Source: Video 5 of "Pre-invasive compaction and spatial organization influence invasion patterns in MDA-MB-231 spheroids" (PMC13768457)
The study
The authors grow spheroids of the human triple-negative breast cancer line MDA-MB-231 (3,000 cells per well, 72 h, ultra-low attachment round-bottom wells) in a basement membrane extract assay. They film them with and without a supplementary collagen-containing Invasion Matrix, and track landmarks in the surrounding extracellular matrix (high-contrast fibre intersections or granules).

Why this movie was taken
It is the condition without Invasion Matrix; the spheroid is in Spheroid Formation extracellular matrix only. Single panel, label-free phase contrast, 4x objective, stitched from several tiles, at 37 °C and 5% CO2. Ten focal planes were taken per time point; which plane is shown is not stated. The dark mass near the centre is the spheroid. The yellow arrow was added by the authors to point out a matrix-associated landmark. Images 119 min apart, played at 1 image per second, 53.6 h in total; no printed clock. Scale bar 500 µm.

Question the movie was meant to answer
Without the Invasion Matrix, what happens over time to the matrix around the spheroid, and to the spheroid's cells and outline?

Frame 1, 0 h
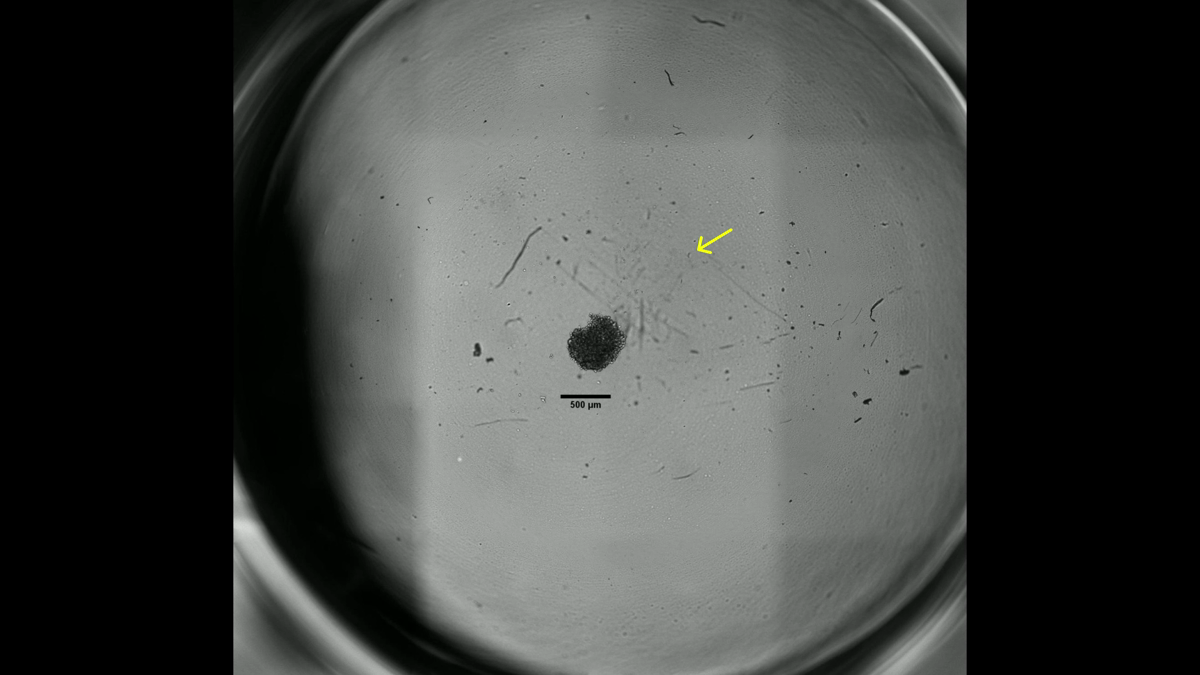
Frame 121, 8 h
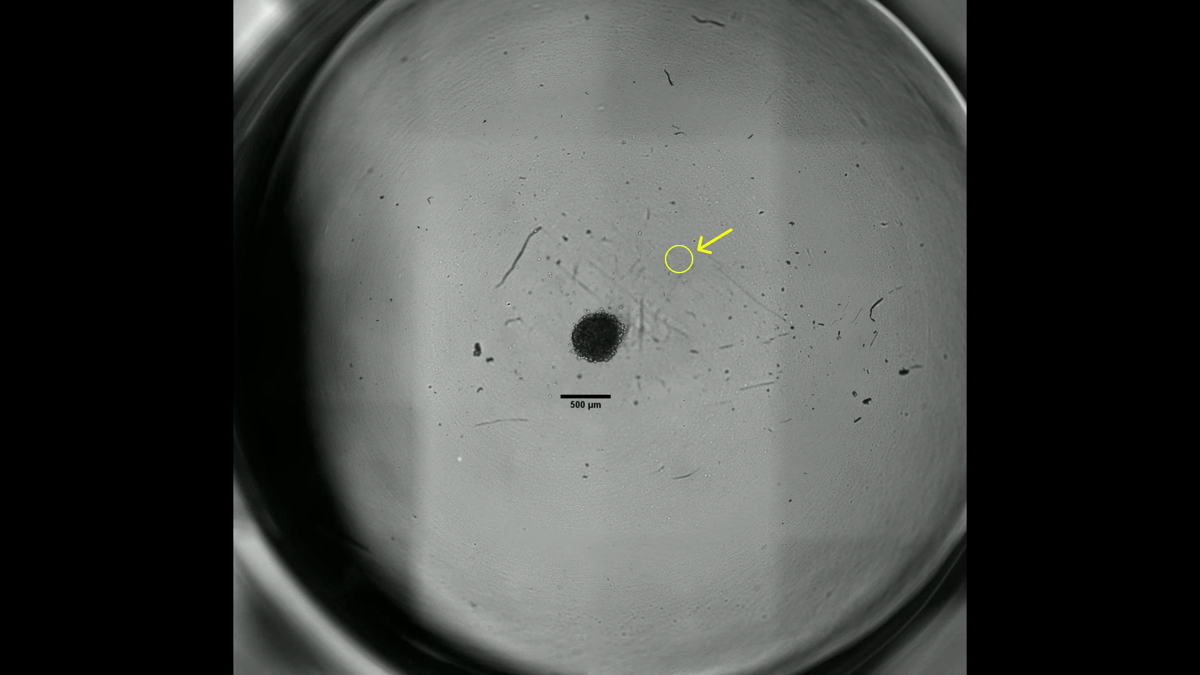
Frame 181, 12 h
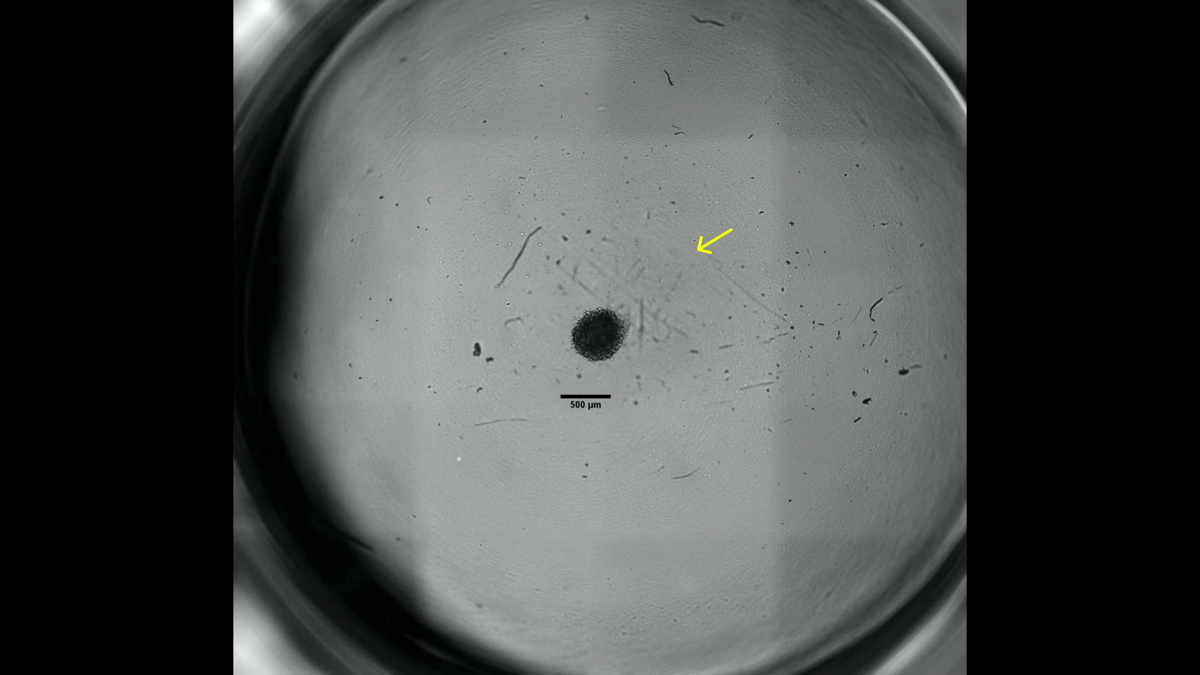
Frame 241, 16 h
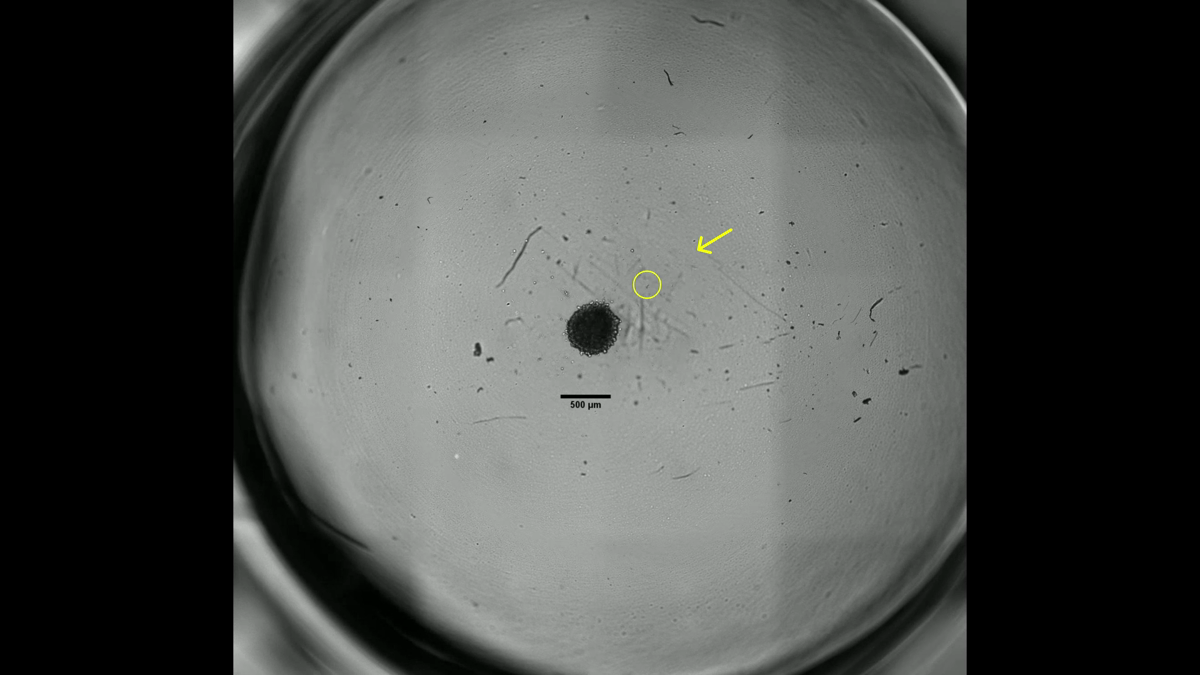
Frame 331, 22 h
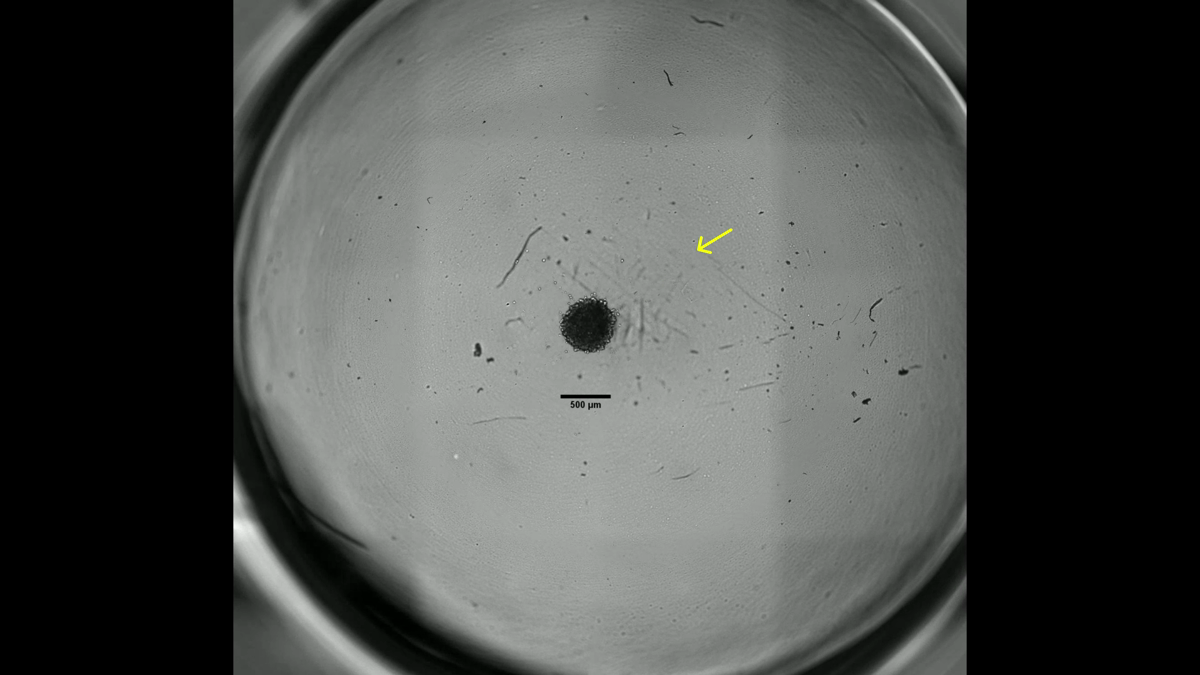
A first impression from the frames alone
Landmark approach is close to exponential: speed falls in proportion to remaining distance. Seen: my measured distances (about 1.28, 0.94, 0.80, 0.69 and 0.57 mm at 0, 8, 12, 16 and 22 h) give mean closing speeds of roughly 42, 35, 27 and 20 µm/h. Divided by the mid-interval distance, each is about 3-4% per hour, so the granule does not speed up as it nears the cells. From 22 to 30 h the fraction rises to about 5-6%, when the spheroid also moves. Established: in a linear elastic gel pulled by a central body, displacement normally falls with distance from the source. Inference: a constant fractional rate is expected if the whole layer contracts uniformly, or if loose material slides with heavy drag down a bowl whose slope grows with radius. A local cell pull fits only if it weakens with time. One landmark cannot separate distance from time, so this is a lead, not a law.

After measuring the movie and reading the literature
Granule speed is not proportional to distance
A marked granule near a breast-cancer cell clump slows as it approaches, and so do most other granules measured from the moving clump, but in this one well far granules are not proportionally faster than near ones, so the proposed proportional law does not hold.

The reader proposed that the arrowed granule closes on the spheroid at 3-4% of its remaining distance per hour, as if the layer contracted uniformly or slid down a bowl.

The limits first. There is one well, no recorded depth, and no cell-free, fixed, inhibitor or second no-matrix movie. Cause cannot be tested here.

The movement is real: scratches on the plate stay within about 0.8 pixel while the granule travels about 0.8 mm. Measured from the spheroid centre it is well described by an exponential, at 4.0% per hour to 26 h (rms 9.7 µm against 41 for a line). But the spheroid slides about 0.2 mm and back, and against the plate the two curves fit almost equally.

Subtracting the fixed background reveals other granules streaming inwards. Automatic linking found tracks in true time order and none in three shuffled controls. Twenty tracks entered the comparison. Most share the landmark's shape: measured from the spheroid, 17 of 20 decelerate and 14 of 20 prefer an exponential. Against the plate this falls to 12 and 8. So the shape is common, but depends partly on the moving reference.

The law needs more than shape: every granule should have the same fractional rate. They do not. The rate falls with distance (rho -0.82), and constant speed predicts left-out tracks better than proportional speed (10.3 against 13.5 µm/h). The pooled speed-distance exponent is 0.3 (-0.1 to 0.5), and near granules match or beat far ones in 6 of 11 intervals. One far granule speeds up on approach (last positions by eye).

Several results limit this. Subtracting spheroid drift leaves a weak but non-zero exponent (0.3, 0.2 to 0.6). The late window cannot separate constant from proportional speed. Time and distance are confounded: pooled speed falls with time, but within tracks the fall is not significant. Relaxing the tracker's speed cap changed nothing, yet a simulation of the whole tracking pipeline recovered too few particles to exclude selection effects.

I conclude, at about 75%, that proportional speed is not the rule in this well. Uniform contraction and a simple bowl lose support; linear elastic pull fits worst. Reeling by cells and passive movement of a loose layer both remain.

The paper gives this granule's 31 µm/h average, without kinetics against distance. Its figures could not be opened. Weak distance dependence is already known for displacement in strongly contracting collagen, so little is new.

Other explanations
1. Uniform contraction, v proportional to r: about 12%. For: landmark; 14 of 20 exponential-like in the spheroid frame. Against: rate depends on radius, worst left-out prediction, pooled exponent 0.3.
2. Simple bowl with slope growing with radius: about 10%, the same evidence both ways. Gravity with another slope, drag or depth stays open.
3. Local pull in a linear elastic gel (r^-2): about 3%. Squared residual 210 against 80 for constant speed. The test uses speed, while the theory concerns displacement.
Mechanisms compatible with the best explanation, untested here:
4. Cells reeling in strands or pulling through a nonlinear fibre network: about 30%. For: weak distance dependence. Against: no strands resolved; one far granule speeds up.
5. Passive movement of a loose layer (settling, drainage, convection, tilt): about 45%. For: the spheroid slides 0.2 mm and back, and the granules' common motion correlates with it (x r=0.58, p=0.06; y r=0.66, p=0.03, 11 intervals, partly built into the fit). Against: convergence from several sides. 
Near-far synchrony (r=0.83, 11 intervals) fits either, and may also arise from the shared reference centre or uneven intervals.

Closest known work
PMC13768457 (source, opened): same granule, same average speed; no distance or time dependence.
PMC7192581 (opened at passages), nearest outside paper: inward matrix deformation around tumour spheroids, growing with time; simulated displacement falls with exponent -2 at low pressure and about -0.2 near the surface at high pressure. Same: weak distance dependence possible. Different: collagen, embedded spheroid, displacement rather than speed. 
PMC11069407 (opened at passages): far-field collagen contracts towards glioblastoma spheroids before migration; no such speed law in the passages read.
PMC8399878 (abstract only): gravity gathers cells at a curved end before Matrigel gels; lead for a passive rival.
Six literature searches showed no exponential approach law. Left as new: only a description of speed against radius in one well.

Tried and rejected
First linker mixed in static scratches; a stricter one found only 7 tracks. The linker used gave none in shuffled time; one outward track along a scratch was removed. Sector histograms were dominated by static specks beyond 1 mm, and some bands show two speeds at one radius; not used. Patch correlation detected few moving patches even in the main movie, so its weak result in Videos 3 and 4 counts for little. The full-pipeline simulation was underpowered. My earlier statements that the landmark is a one-granule coincidence, and that the whole group roughly halves its speed, were withdrawn after a check: most tracks decelerate in the spheroid frame, and within-track slowing with time is not significant.

